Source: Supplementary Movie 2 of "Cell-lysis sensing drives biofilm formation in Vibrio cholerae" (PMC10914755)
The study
The authors ask whether and how V. cholerae cells alter their biofilm lifecycle when other cells around them are lysed, using lytic phage, mechanically produced cell lysates and mutants of the pathway for norspermidine, a cytoplasmic polyamine.

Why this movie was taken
It compares growth with and without lysate for norspermidine pathway mutants. Four panels, left to right as labelled: wild type (WT) untreated; WT + WT lysate; WT + lysate from a ΔnspC mutant, which lacks an enzyme needed to make norspermidine; and mbaA* + WT lysate, where the growing cells carry a mutated-active-site, norspermidine-unresponsive allele of the inner-membrane receptor MbaA. Lysates were made by mechanically disrupting overnight cultures. Cells grew in static culture in minimal medium in 96-well plates at 30 °C. Brightfield, 10× air objective, no fluorescent marker; multicellular structures attenuate light more than planktonic cells. One image every 30 min; printed clock 00:00 to 18:30 h. Scale bar 100 µm.

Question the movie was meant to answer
How does growth over time compare among the four conditions, and does it depend on the source of the lysate or the genotype of the growing cells?

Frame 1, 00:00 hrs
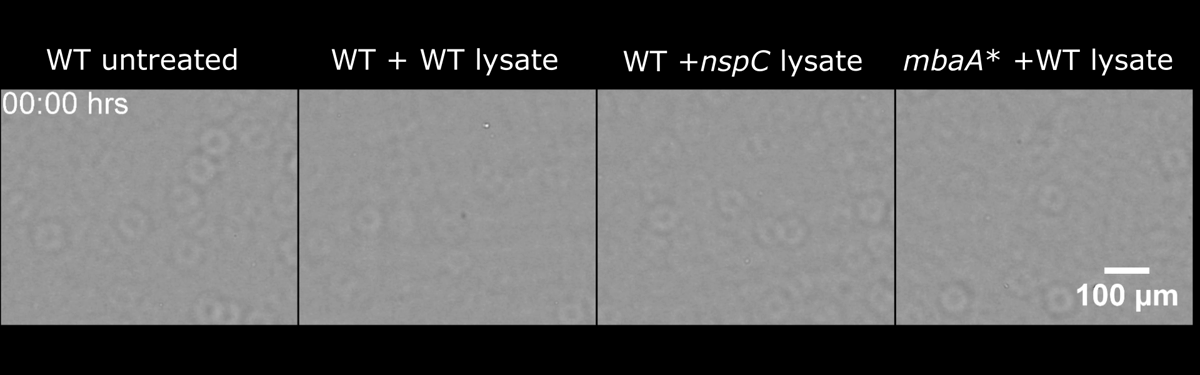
Each well holds *V. cholerae*, a bacterium that alternates between swimming cells and surface-attached biofilms held together by secreted matrix of polysaccharide and proteins. In other work, high cyclic di-GMP turns on matrix genes, while low levels, together with high-density quorum sensing, favour dispersal. MbaA, in the inner membrane, helps set that level: when the periplasmic protein NspS carries norspermidine, MbaA shifts toward making cyclic di-GMP; otherwise it tends to degrade it. Because norspermidine is normally kept in the cytoplasm, its appearance outside could tell survivors that related cells have burst.

The panels test that idea from both ends. ΔnspC lysate should supply cell contents without norspermidine, and mbaA* cells should be unable to respond to it. Since lysate also brings nutrients, DNA and debris, these two conditions help separate signalling from feeding.

At 00:00 all four populations are still at the starting point: the fields are nearly uniform, with no light-attenuating clusters, so no biofilm has formed. Individual cells are hardly resolvable at 10× brightfield, so a sparse inoculum is probably present but unseen. The small bright speck in WT + WT lysate could be a lysate particle or a small clump; it is not evidence of a response. Any later divergence therefore starts from similarly bare surfaces.

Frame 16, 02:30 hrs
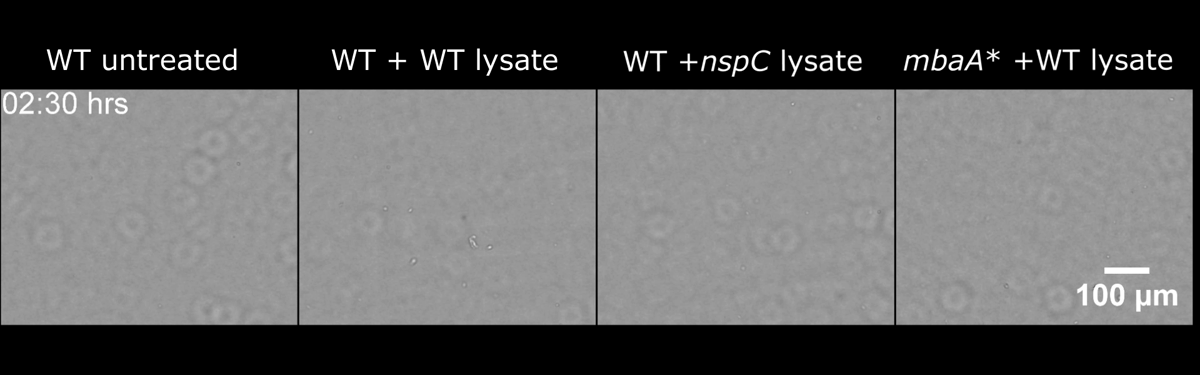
All four populations are probably still in an early, low-density phase: cells may be adapting and dividing, but no anchored, light-attenuating biofilm appears on any surface by 02:30. Untreated WT and mbaA* + WT lysate are essentially unchanged. With WT lysate, a handful of small bright particles lie in the field at 02:30, where only one was visible half an hour earlier. They could be settling lysate fragments or young clumps of cells; only if they stay put and enlarge would they count as biofilm.

Caution is warranted because a much larger aggregate in WT + ΔnspC lysate was present at 00:30 and gone by 01:00, too brief for a biofilm to grow and disperse and more like loose material drifting through. The speck noted at 00:00 likewise vanished by 00:30, so it was not an attached founder. Any norspermidine sensing could already be altering cyclic di-GMP, but matrix production and cell division would need longer to make that visible.

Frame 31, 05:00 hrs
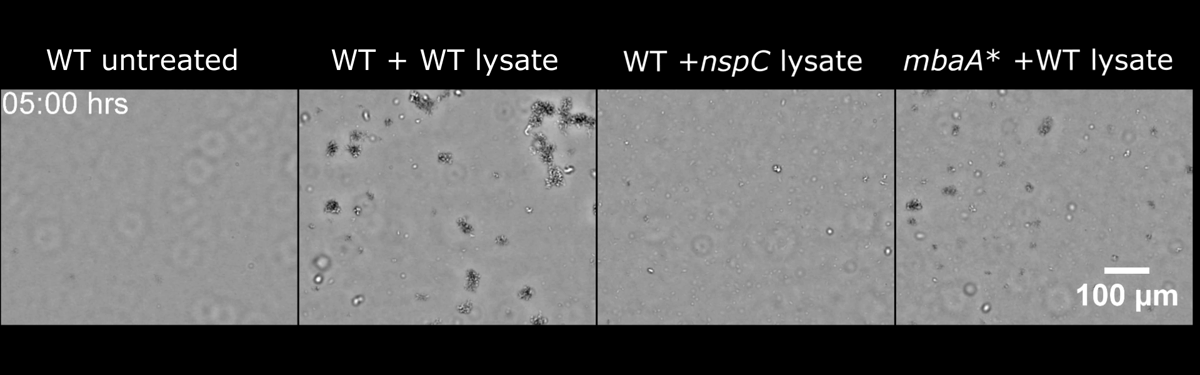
Wild-type cells given WT lysate are now building multicellular aggregates. Sparse small clumps become more numerous from 03:30, turn dense and light-attenuating by 04:00–04:30, and by 05:00 include branching chains over 100 µm long. Cell division within sticky matrix probably contributes, but chains this long appearing within half an hour suggest that existing clumps also collide and cohere. Many shift between time points, so they are probably suspended or loosely settled; my earlier requirement that clumps stay put was too strict for this aggregation.

mbaA* cells with WT lysate also form clumps, but fewer and smaller, whereas ΔnspC lysate yields mainly small scattered particles. Untreated WT shows no clear clusters, although planktonic growth could go unseen. The ranking fits norspermidine acting through MbaA to raise cyclic di-GMP and promote matrix production. Feeding alone explains it poorly, but the mbaA* clumps suggest an additional MbaA-independent contribution, perhaps sticky lysate debris or another lysate component.

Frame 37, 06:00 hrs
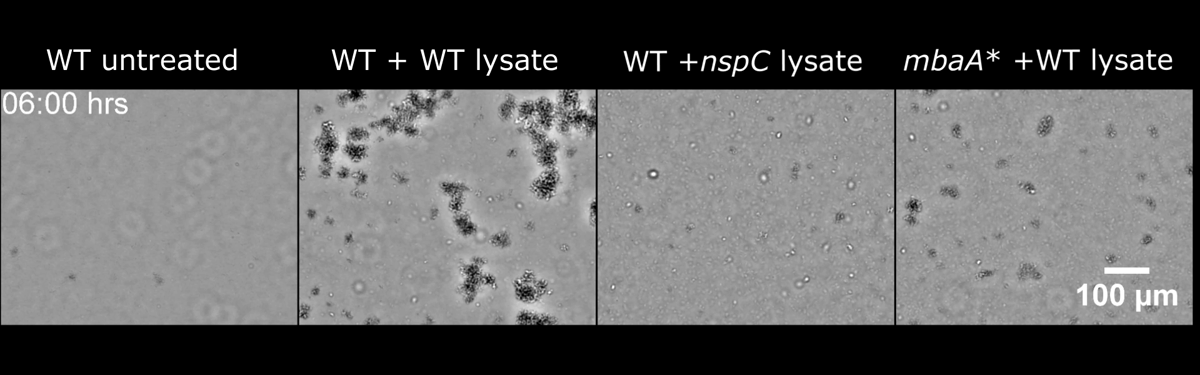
Wild-type cells with WT lysate are enlarging their aggregates in two ways, more than doubling the area they cover between 05:00 and 06:00. Most established clumps stay in nearly the same places while becoming broader and darker, as expected if cells divide and remain trapped in matrix. Whole pieces also join: a beaded chain appears near the upper edge by 05:30, and by 06:00 a new arm extends from a previously isolated central clump. Such abrupt additions are better explained by settling and sticking than by division.

This steadiness revises my view that the clumps are mostly suspended; many are now settled or attached, though brightfield cannot tell which. mbaA* clumps also hold position and nearly double in area, from about 3 to 5% of the field, and a new one consolidates between 05:30 and 06:00. Their proportional growth is therefore not far behind wild type's, so the gap so far comes mainly from how many clumps formed and how many whole pieces were captured. That still fits norspermidine sensing through MbaA promoting cohesive matrix, while the mbaA* growth supports an MbaA-independent contribution. ΔnspC lysate still gives mostly small, shifting particles, with a few faint clumps by 06:00. Untreated WT has a few tiny, stationary dark spots, possibly its first microcolonies.

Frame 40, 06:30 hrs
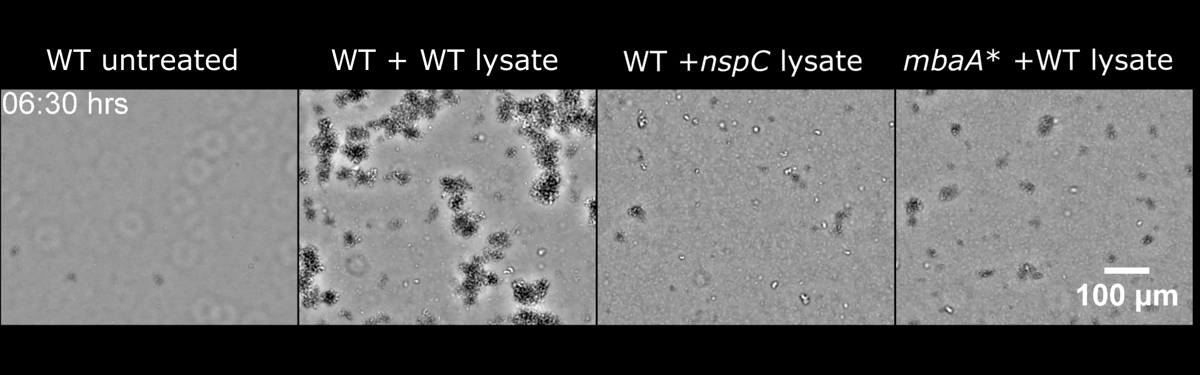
Wild-type cells with WT lysate keep gaining biomass through both growth and capture. Settled clumps broaden in place, neighbouring ones in the upper left nearly close into a row, and a single clump gains a side lobe. At the left edge, a mass roughly 100 µm long now sits where only small clumps were, too much for half an hour of division, so it probably drifted in or settled and stuck. One lower clump also changes outline, suggesting these aggregates are still cohesive but deformable.

With ΔnspC lysate, a few faint clumps stay near their 06:00 positions and become larger and darker, while bright particles around them come and go. Wild-type cells can therefore start aggregating without lysate norspermidine, only later and less. mbaA* clumps mostly hold position with little net gain, but they appeared more than an hour before those with ΔnspC lysate. Both conditions show aggregation that does not need norspermidine sensed through MbaA, though the different timing means they need not share one cause. Untreated WT's dark spots persist in place, strengthening the case for attached microcolonies.

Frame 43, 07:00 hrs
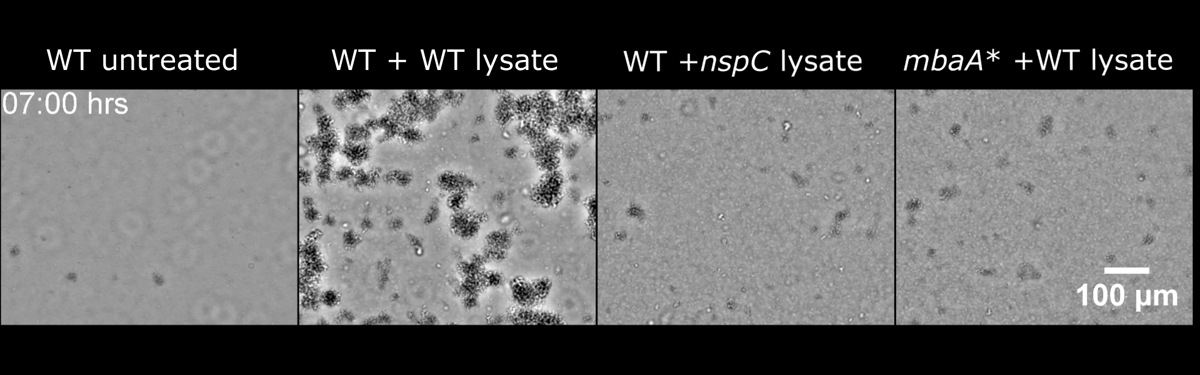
Wild-type cells with WT lysate are now growing mainly at the margins of biomass already settled: about 70% of the newly covered area lies within a few micrometres of existing clumps, as expected if daughter cells stay trapped in matrix. Capture still seeds the gaps. In the open centre, a faint streak lengthens to roughly 70 µm, a new fragment appears with a bright particle at its tip, and another piece caps the mass at the left edge. Half an hour of division could hardly produce these, so suspended clumps have probably settled and stuck.

Untreated WT's three dark spots enlarge slightly in place, now good evidence for slow-growing microcolonies without lysate. With ΔnspC lysate, many bright particles have gone while the few dark clumps remain, separating loose material from settled aggregates. mbaA* clumps also remain, but look paler and gain no obvious area; early cell loss is possible, but a focus change or denser planktonic cells could also lower contrast. The WT-lysate advantage still requires both norspermidine-containing lysate and responsive MbaA.

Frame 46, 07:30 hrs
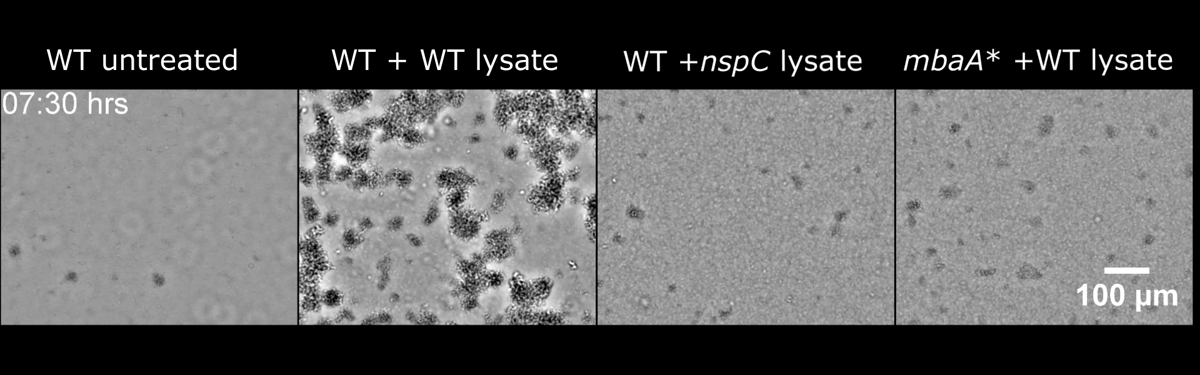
Wild-type cells with WT lysate have shifted further toward growth of biomass already in place, with most newly covered area now at clump margins. In the gaps, small clumps present at 07:00 become denser and rounder, or spread, without moving, as expected if daughter cells stay trapped in matrix. Capture still contributes: one faint central clump lengthens from roughly 30 to 55 µm, and a piece beside the large right-hand chain extends, more than division would readily give in half an hour. The large aggregates broaden at their edges, where cells probably have better access to nutrients.

mbaA* clumps persist at similar size, which weakens my suggestion of early cell loss. With ΔnspC lysate, almost all bright particles are gone but the dark clumps remain. Both wells have a finely grained background that may be dense planktonic cells; if so, those populations are growing but mostly not aggregating, which would argue against nutrient limitation. Untreated WT's three microcolonies stay fixed and keep darkening and widening by a few micrometres, at the same pace as over the previous half hour, and faint new specks now dot the surface around them.

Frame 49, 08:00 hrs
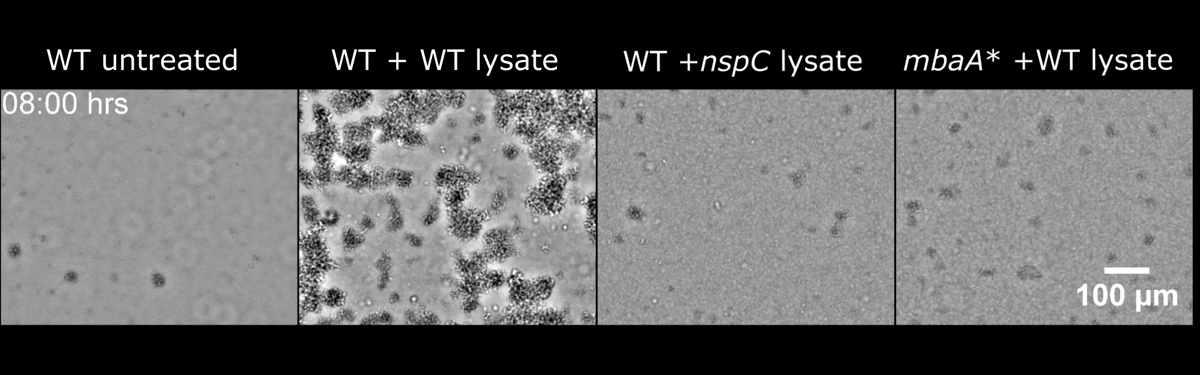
Wild-type cells with WT lysate are merging separate clumps into a more continuous biofilm, mostly by growing outward from the edges: roughly four-fifths of the newly covered area borders biomass that was already there, and the upper-left row closes its last narrow gaps this way. Capture is now the minor route, but still visible. A compact clump in the gap, about 40 µm across at 07:30, now carries a curved tail and spans roughly 85 µm. Division in half an hour could hardly supply that, so a suspended strand probably settled and stuck. Near the left edge, an isolated clump stays put but becomes ring-like and joins its neighbour. Two faint clumps lower in the gap gain nothing, so not every settled piece expands.

Untreated WT is also growing: its three microcolonies reach roughly 35 µm and darken, and the specks around them become more numerous. ΔnspC-lysate clumps hold position and mbaA* clumps gain no clear area. WT-lysate biomass thus stays far ahead, consistent with norspermidine sensing through MbaA favouring cohesive matrix, although matrix itself is not visible here.

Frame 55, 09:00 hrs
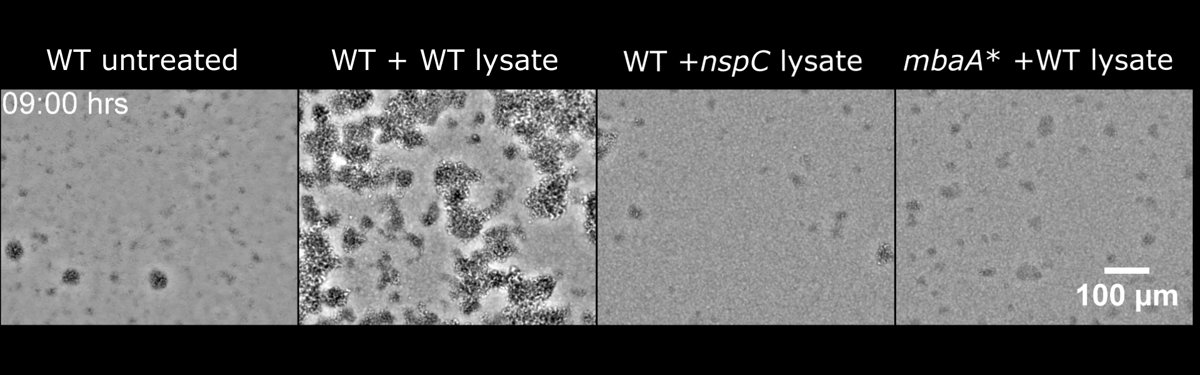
Untreated wild-type cells are now building many biofilms of their own. Their three established microcolonies darken and widen in place, from roughly 30 to 40 µm, while the faint specks around them become distinct dark clusters and more than double in number by 09:00. This fits attached cells dividing within matrix until they become visible, although settling or a small focus shift may add to the count. Lysate is therefore not required for biofilm formation; WT lysate made aggregation earlier and far larger.

With WT lysate, large aggregates hold their outlines, and net expansion has almost stopped. The ring-like clump fills in, but the tailed clump turns diffuse and nearby fragments change shape, suggesting weakly held pieces.

With ΔnspC lysate, two clumps appear at the field edges by 09:00, probably by drifting in, while older ones fade slightly. mbaA* clumps also stay put and pale without growing. Loss of cells or denser planktonic growth could explain this fading.

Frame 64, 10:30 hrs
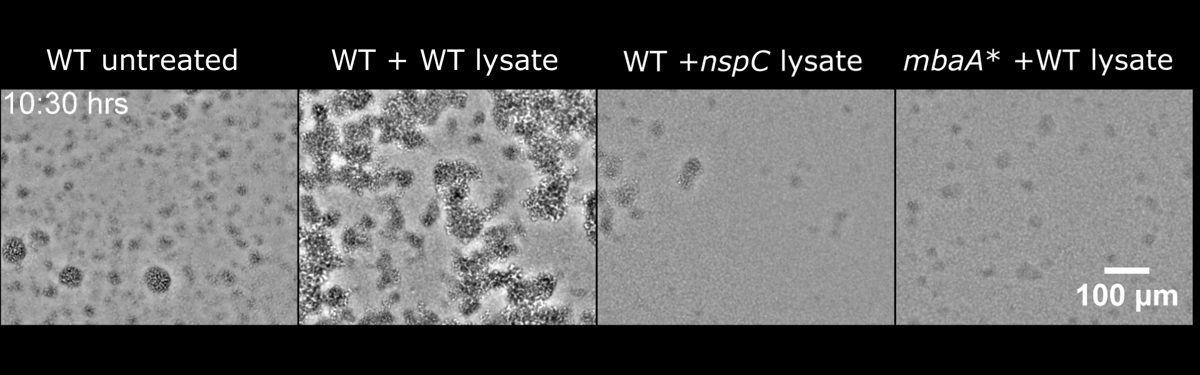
Untreated wild-type cells are now in their main phase of microcolony growth. Many small clusters darken and widen in place, from barely visible specks to roughly 25 µm, and the three oldest grow from about 40 to 55 µm. Such gradual, rounded enlargement fits division within matrix and makes a focus shift an unlikely sole explanation for the new clusters.

This reverses the 05:00 ranking: untreated cells now hold more settled biofilm than either ΔnspC-lysate or mbaA* cells. mbaA* clumps fade in place, and so do fixed ΔnspC-lysate clumps, while larger loose aggregates enter, rearrange and leave between time points. Perhaps lysate nutrients brought these populations to high density sooner, triggering quorum-sensing-linked matrix shutdown or dispersal; dense planktonic cells lowering contrast remains an alternative.

Wild-type cells with WT lysate barely expand but retain their large aggregates. Norspermidine sensing through MbaA may therefore sustain biofilm as well as promote its formation.

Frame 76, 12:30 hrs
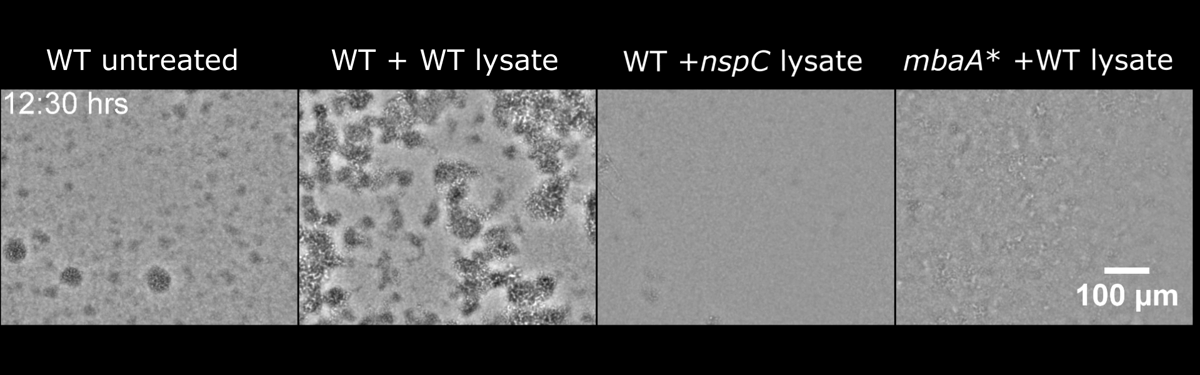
Untreated wild-type cells have passed their peak and probably begun to disperse. Their three oldest microcolonies widen to about 60 µm by 11:00–11:30, then narrow to roughly 50 µm by 12:30, while the many small clusters pale in place from about 11:30 and several are barely detectable by 12:30. What I called their main growth phase at 10:30 was therefore close to its end. In other work, high cell density and starvation lower matrix production and activate matrix release. Denser planktonic cells could also reduce contrast, but narrowing points to real loss at the rim.

Wild-type cells with WT lysate keep their large aggregates, but thin arms and bridges in the central mass fade and narrow while compact lobes stay. This uneven loss suggests cells leaving weakly held parts, not only clouding of the medium.

Fixed clumps with ΔnspC lysate almost vanish; a loose group is present by 11:30 and has mostly gone by 12:30. mbaA* clumps fade steadily until 12:00, then a grainy texture appears within half an hour, too abrupt for renewed division and perhaps cells or debris settling, or a forming surface film. Retention still tracks norspermidine plus responsive MbaA.

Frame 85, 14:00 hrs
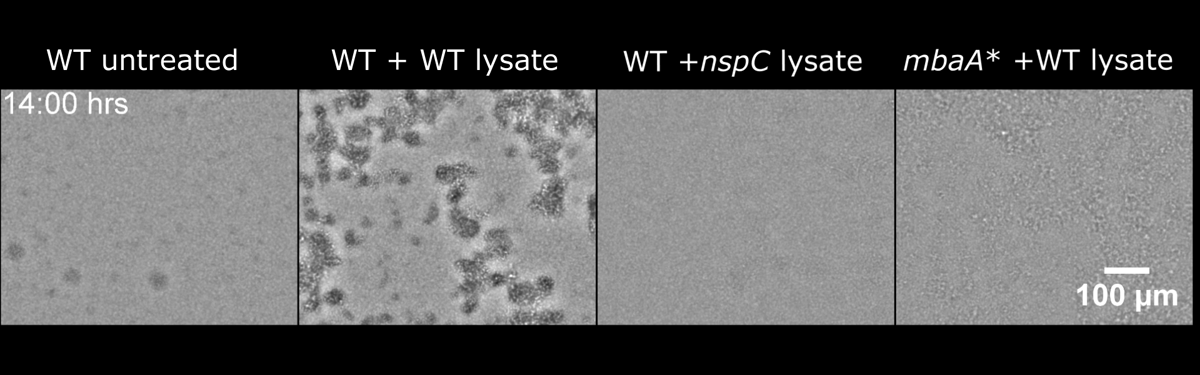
Untreated wild-type cells are now dispersing, leaving biofilms much as the ΔnspC-lysate population did earlier. Their small clusters fade in place and have nearly all gone by 14:00; the three oldest microcolonies pale steadily and narrow by about a fifth, to roughly 40 µm. They neither drift nor break apart, so cells are probably leaving piecemeal as matrix production falls and matrix is loosened. Clouding could add to the paling, but explains the narrowing less well.

Wild-type cells with WT lysate resist this loss without escaping it: covered area falls by about a fifth as small gap clumps and thin connections fade, so the network breaks into separate lobes. The compact lobes keep their positions and most of their density. Norspermidine sensing probably keeps cyclic di-GMP high enough to delay dispersal, though sheer aggregate size could also slow cell loss.

With ΔnspC lysate, no clear clump remains. mbaA* graininess spreads across the field, but the individual grains are almost completely rearranged each half hour, unlike the anchored aggregates with WT lysate. They are therefore probably mobile cells or small loose aggregates, or a fluid surface film, and form no dense microcolonies.

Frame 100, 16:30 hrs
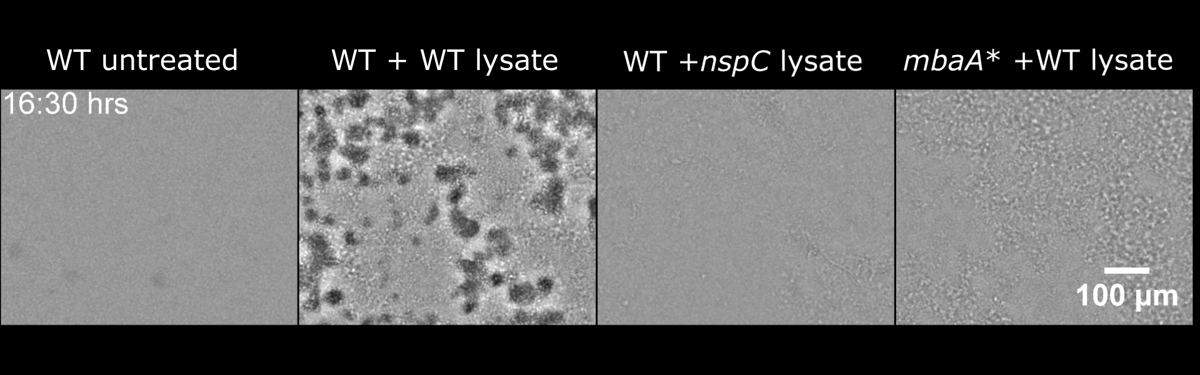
Untreated wild-type cells have almost finished leaving the surface, as far as contrast shows. The last small clusters disappear by about 15:00, and the three oldest microcolonies keep paling in place until only faint traces remain at 16:30. They now pale with little change in width, so cells may be thinning throughout as matrix loosens, but clouding of the medium would look similar.

Wild-type cells with WT lysate instead hold on: compact aggregates keep their outlines and positions, and even the faint clumps in the gaps persist, so the erosion I described at 14:00 has largely stalled. The aggregates look darker by 16:30, but without widening, so this may be altered contrast rather than growth.

Graininess now spreads through their gaps from about 14:30 and coarsens in mbaA*, still rearranging between time points. With ΔnspC lysate it shows as faint, wandering patches, clearest and wrinkle-like from 15:30. It is therefore not mbaA*-specific and needs neither lysate norspermidine nor responsive MbaA. An out-of-focus film at the air–liquid interface, or accumulating cells and debris, could explain it; in other work, dense *V. cholerae* also clumps in liquid without its matrix polysaccharide [PMC6351105]. Retention of dense aggregates still requires both.

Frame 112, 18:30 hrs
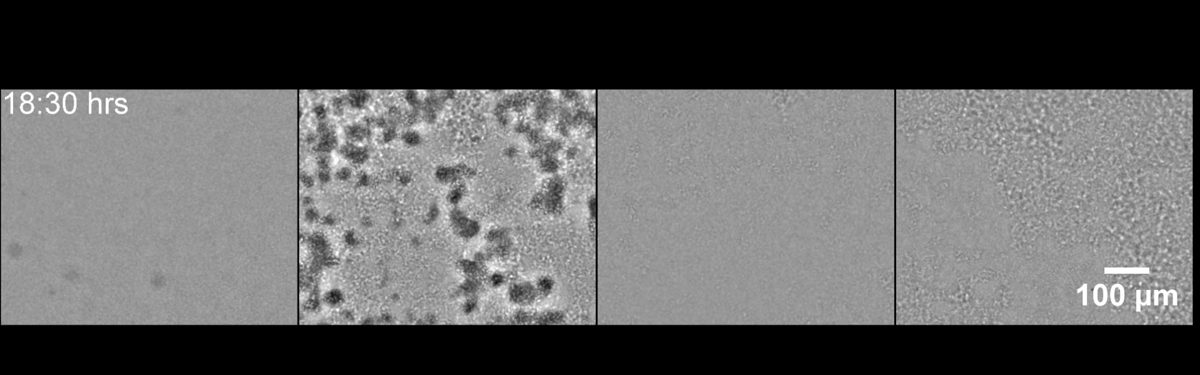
Wild-type cells with WT lysate end the movie still holding their dense aggregates, with outlines and positions essentially unchanged, so growth and dispersal have both nearly stopped. The same lysate does not preserve clumps in mbaA*, and ΔnspC lysate does not preserve them in wild type. Sustained retention therefore depends on both the lysate source and MbaA, probably through norspermidine keeping cyclic di-GMP and matrix production high.

Untreated cells' three oldest microcolonies persist and become slightly clearer by 18:00–18:30. This corrects my 16:30 view that dispersal was almost complete: a residue remains, and changing turbidity probably contributed to the earlier paling.

The grainy material behaves differently from anchored biofilm. With ΔnspC lysate, its patches shift or vanish within half an hour. In mbaA*, it clears from one side by 17:00–17:30, leaving a sharper-edged sheet whose grain pattern is now partly preserved between time points but shifts by about 5–10 µm. The material has therefore become more cohesive while still creeping as a unit, which favours a floating film or loose mat over attached microcolonies; settled cells or debris remain possible.

